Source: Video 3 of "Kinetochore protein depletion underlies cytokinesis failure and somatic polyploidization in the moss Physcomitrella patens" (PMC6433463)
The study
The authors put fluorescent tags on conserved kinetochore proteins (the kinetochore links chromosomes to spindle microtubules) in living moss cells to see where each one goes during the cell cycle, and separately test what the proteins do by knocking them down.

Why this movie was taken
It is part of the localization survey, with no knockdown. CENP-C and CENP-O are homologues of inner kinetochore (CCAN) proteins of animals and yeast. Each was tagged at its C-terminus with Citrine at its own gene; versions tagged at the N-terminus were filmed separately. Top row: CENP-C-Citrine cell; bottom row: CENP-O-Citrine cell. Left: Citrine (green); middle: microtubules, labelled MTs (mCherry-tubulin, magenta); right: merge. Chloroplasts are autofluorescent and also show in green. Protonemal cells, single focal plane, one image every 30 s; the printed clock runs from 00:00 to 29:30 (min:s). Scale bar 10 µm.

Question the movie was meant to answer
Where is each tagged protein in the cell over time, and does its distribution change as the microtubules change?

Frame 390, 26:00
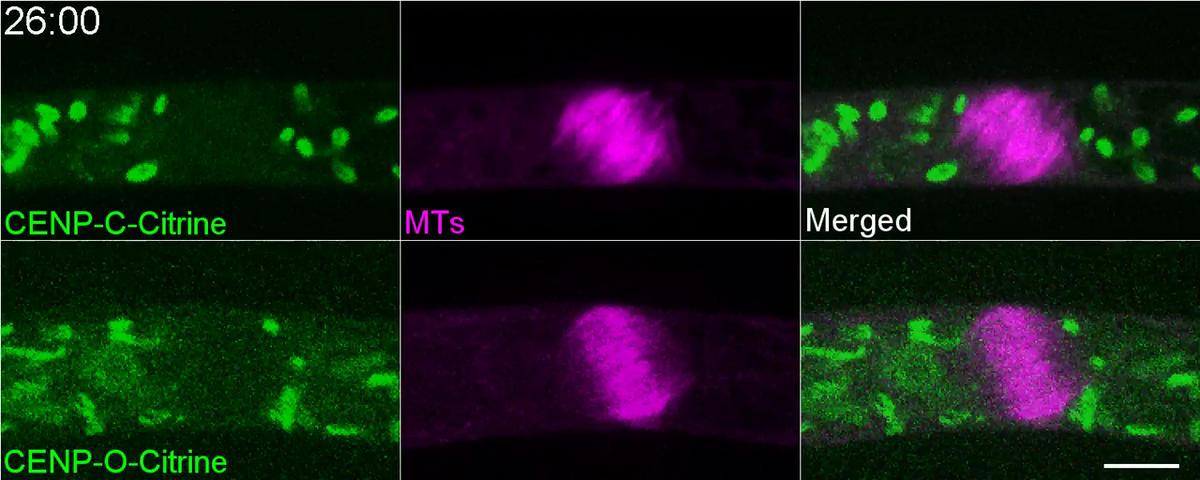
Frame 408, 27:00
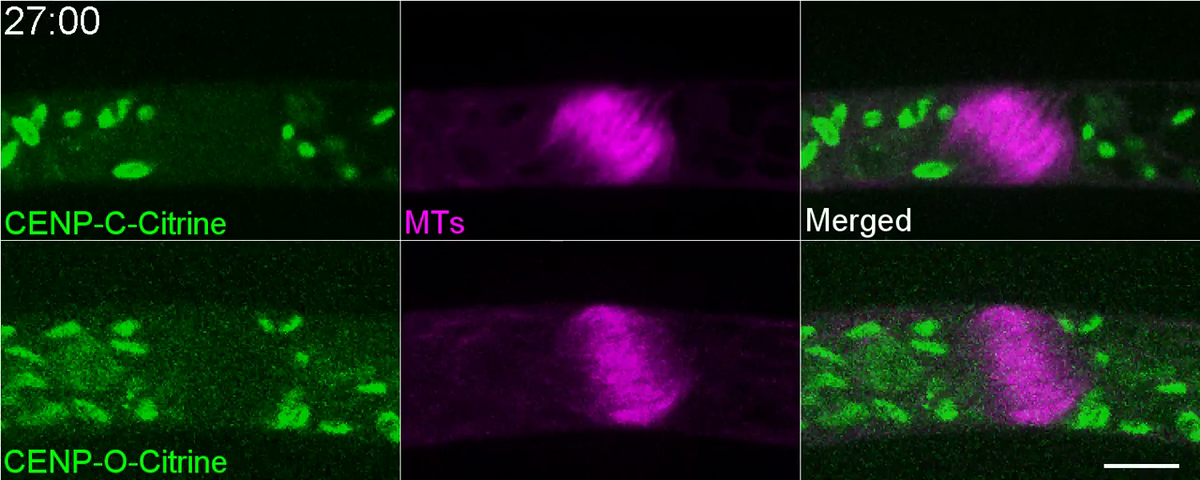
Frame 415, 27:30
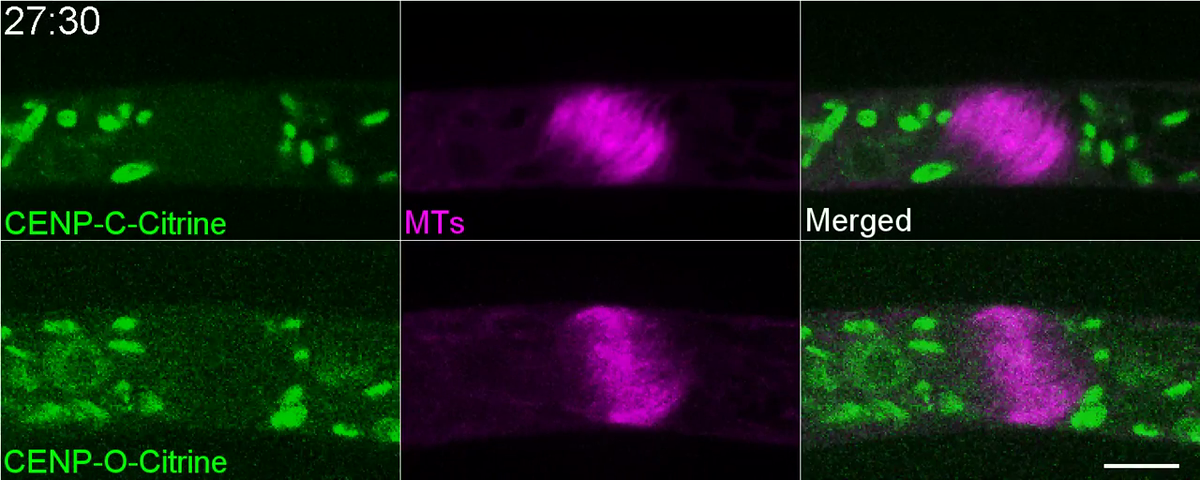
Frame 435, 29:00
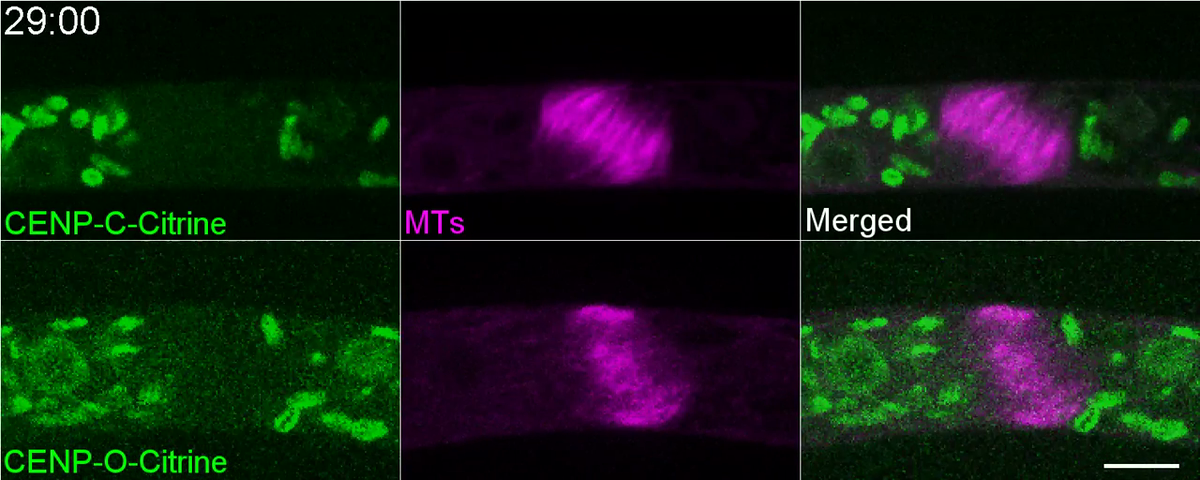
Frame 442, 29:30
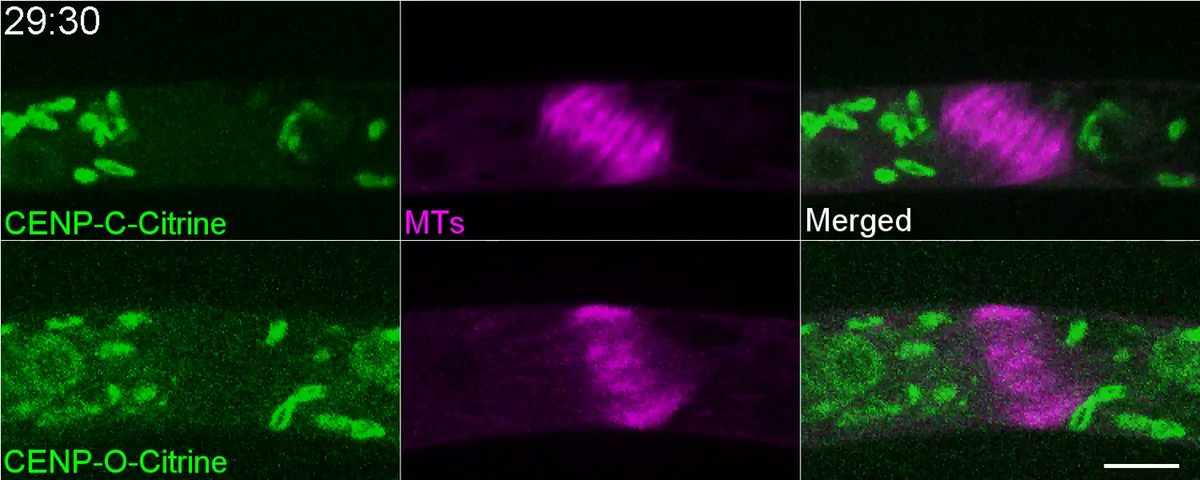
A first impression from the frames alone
CENP-C dots fade from daughter centromeres during cytokinesis, well after microtubules have left them. The dots survive the clearing of polar microtubules (about 20:00) for several minutes, spread apart, then dim one by one between about 24:00 and 27:30 while the phragmoplast is still dense. Loss is therefore not timed to loss of microtubule attachment; it coincides better with nuclear re-formation. CENP-C is usually thought of as constitutive at centromeres, so timed release would be notable. Defocus, masking and bleaching remain possible in one plane.

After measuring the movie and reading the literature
Moss CENP-C leaves centromeres after division
In one dividing moss cell the CENP-C spots in the one daughter nucleus that can be followed outlast microtubule withdrawal by several minutes and then fade, an example of the post-mitotic loss of CENP-C that the source paper already reports and measures.

What cannot be settled comes first: no CENP-A in the same cell, no depth information, and only one of two daughter nuclei visible. Everything measured in this movie is one nucleus in one cell.

CENP-C, an inner kinetochore protein, is usually thought to sit on centromeres throughout the cell cycle. In the visible daughter nucleus its dots outlast the microtubules: tubulin at the cluster falls from 172 at 19:00 to 38 at 20:00 and to the cytosolic level by 21:00, while dots stay clear, spread into a ring and peak in contrast at 24:00. Their brightness then halves by 25:00 (76 to 37 grey levels), holds near 33 to 28:00 and ends near 18. The phragmoplast stays dense. 'One by one' is not supported: the number of detected spots does not fall steadily.

Artefacts explain part at most. In the fading window reference Citrine falls 4% and the nuclear median rises 3 levels, though the reference had dropped by a quarter before it. The nucleus remains in the plane, since tubulin exclusion deepens to 28:00. But a one-minute halving in a moving nucleus probably includes focus change.

Independent data secure the loss but not this timing. In Video 2 (N-terminal tag, z-projection, one cell) dots are visible until 02:00, when the phragmoplast has reached the cell edges, and none are found from 02:05; its CENP-A companion cell keeps its dots. The paper's plot, four cells per line, last detects CENP-C at 30-45 min after nuclear envelope breakdown, against a halving at about 16 min here. The early fade may reflect the single plane, the dimmer tagged line or cell variation.

On interpretation: that loss is not simultaneous with microtubule withdrawal is supported in this nucleus. That it is tied to nuclear re-formation is not shown. The nuclear Citrine ratio rises before and during the fade, but tubulin exclusion appears after the steep fall. Delayed detachment effects, mitotic-exit signalling and degradation are all untested.

The source paper already reports this, in text citing this movie, in Fig 1B and in fig 1-S4, titled 'CENP-C is not a constitutive centromeric protein'; its Discussion considers CENP-A loading. Fig 1-S1 and 1-S2 show both tags were made and CENP-A persists. A later Arabidopsis paper treats the moss result as known. What remains new is a one-nucleus time course, of low interest.

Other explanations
Defocus or nuclear movement: probably adds to the one-minute halving and to the early timing (dots halve about 16 min after nuclear envelope breakdown here; projected signal is last measured at 30-45 min in fig 1-S4C). As sole cause about 15%. Against it as sole cause: tubulin exclusion deepens to 28:00, so the plane still cuts the nucleus, and dots vanish in z-projections. Bleaching: about 5% as sole cause; reference steady in the fading window and loss repeats at 5-min intervals, but the reference did drop before 24:00, and a cytosolic control cannot exclude bleaching of a slowly exchanging bound pool. Chloroplast masking: not the cause for the followed nucleus at 23:30-25:00; prevents scoring the other. Contrast loss against a refilling nucleus: not the main cause, nuclear median rose only 44 to 47. In Video 2, crowded chloroplasts could hide faint residual dots. Tag effect: lines differ (C-terminal line has strong diffuse nuclear signal before mitosis, N-terminal line has clear dots; main sheets and), so timing may be tag-dependent; loss is seen with both. Loss caused by detachment: simultaneous loss contradicted in this nucleus; delayed effect open.

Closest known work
PMC6433463 (source, opened): same phenomenon, this movie cited, measured in four cells with CENP-A control; left over is only a 30-s time course in one nucleus. PMC12526889 (Arabidopsis kinetochores, opened): restates that moss CENP-C is 'absent post M phase, unlike in other organisms'; Arabidopsis CENP-C stays in interphase and mitosis. PMC8942963 (chicken FRAP, abstract opening only): CENP-C mobile in interphase and immobile in mitosis; loss from centromeres not stated there. PMC11757159 (human, abstract only): centromere network bound throughout the cell cycle.

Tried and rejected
First automatic dot count: no clean trend, misplaced centres and chloroplast edges; replaced by hand-placed ellipses. Spot number as a measure of loss: did not fall steadily, so only brightness is used. Scoring the other daughter: blocked by chloroplasts. Videos 1 and 4: end too early. Return of CENP-C dots in Video 2: not seen in frames sampled to 04:30, and the CENP-C panel is blank in the frames checked from 05:20, so I rely on fig 1-S4 for recovery. Tubulin exclusion as a marker that nuclear re-formation precedes loss: came out against. Literature searches found no independent report of this loss.

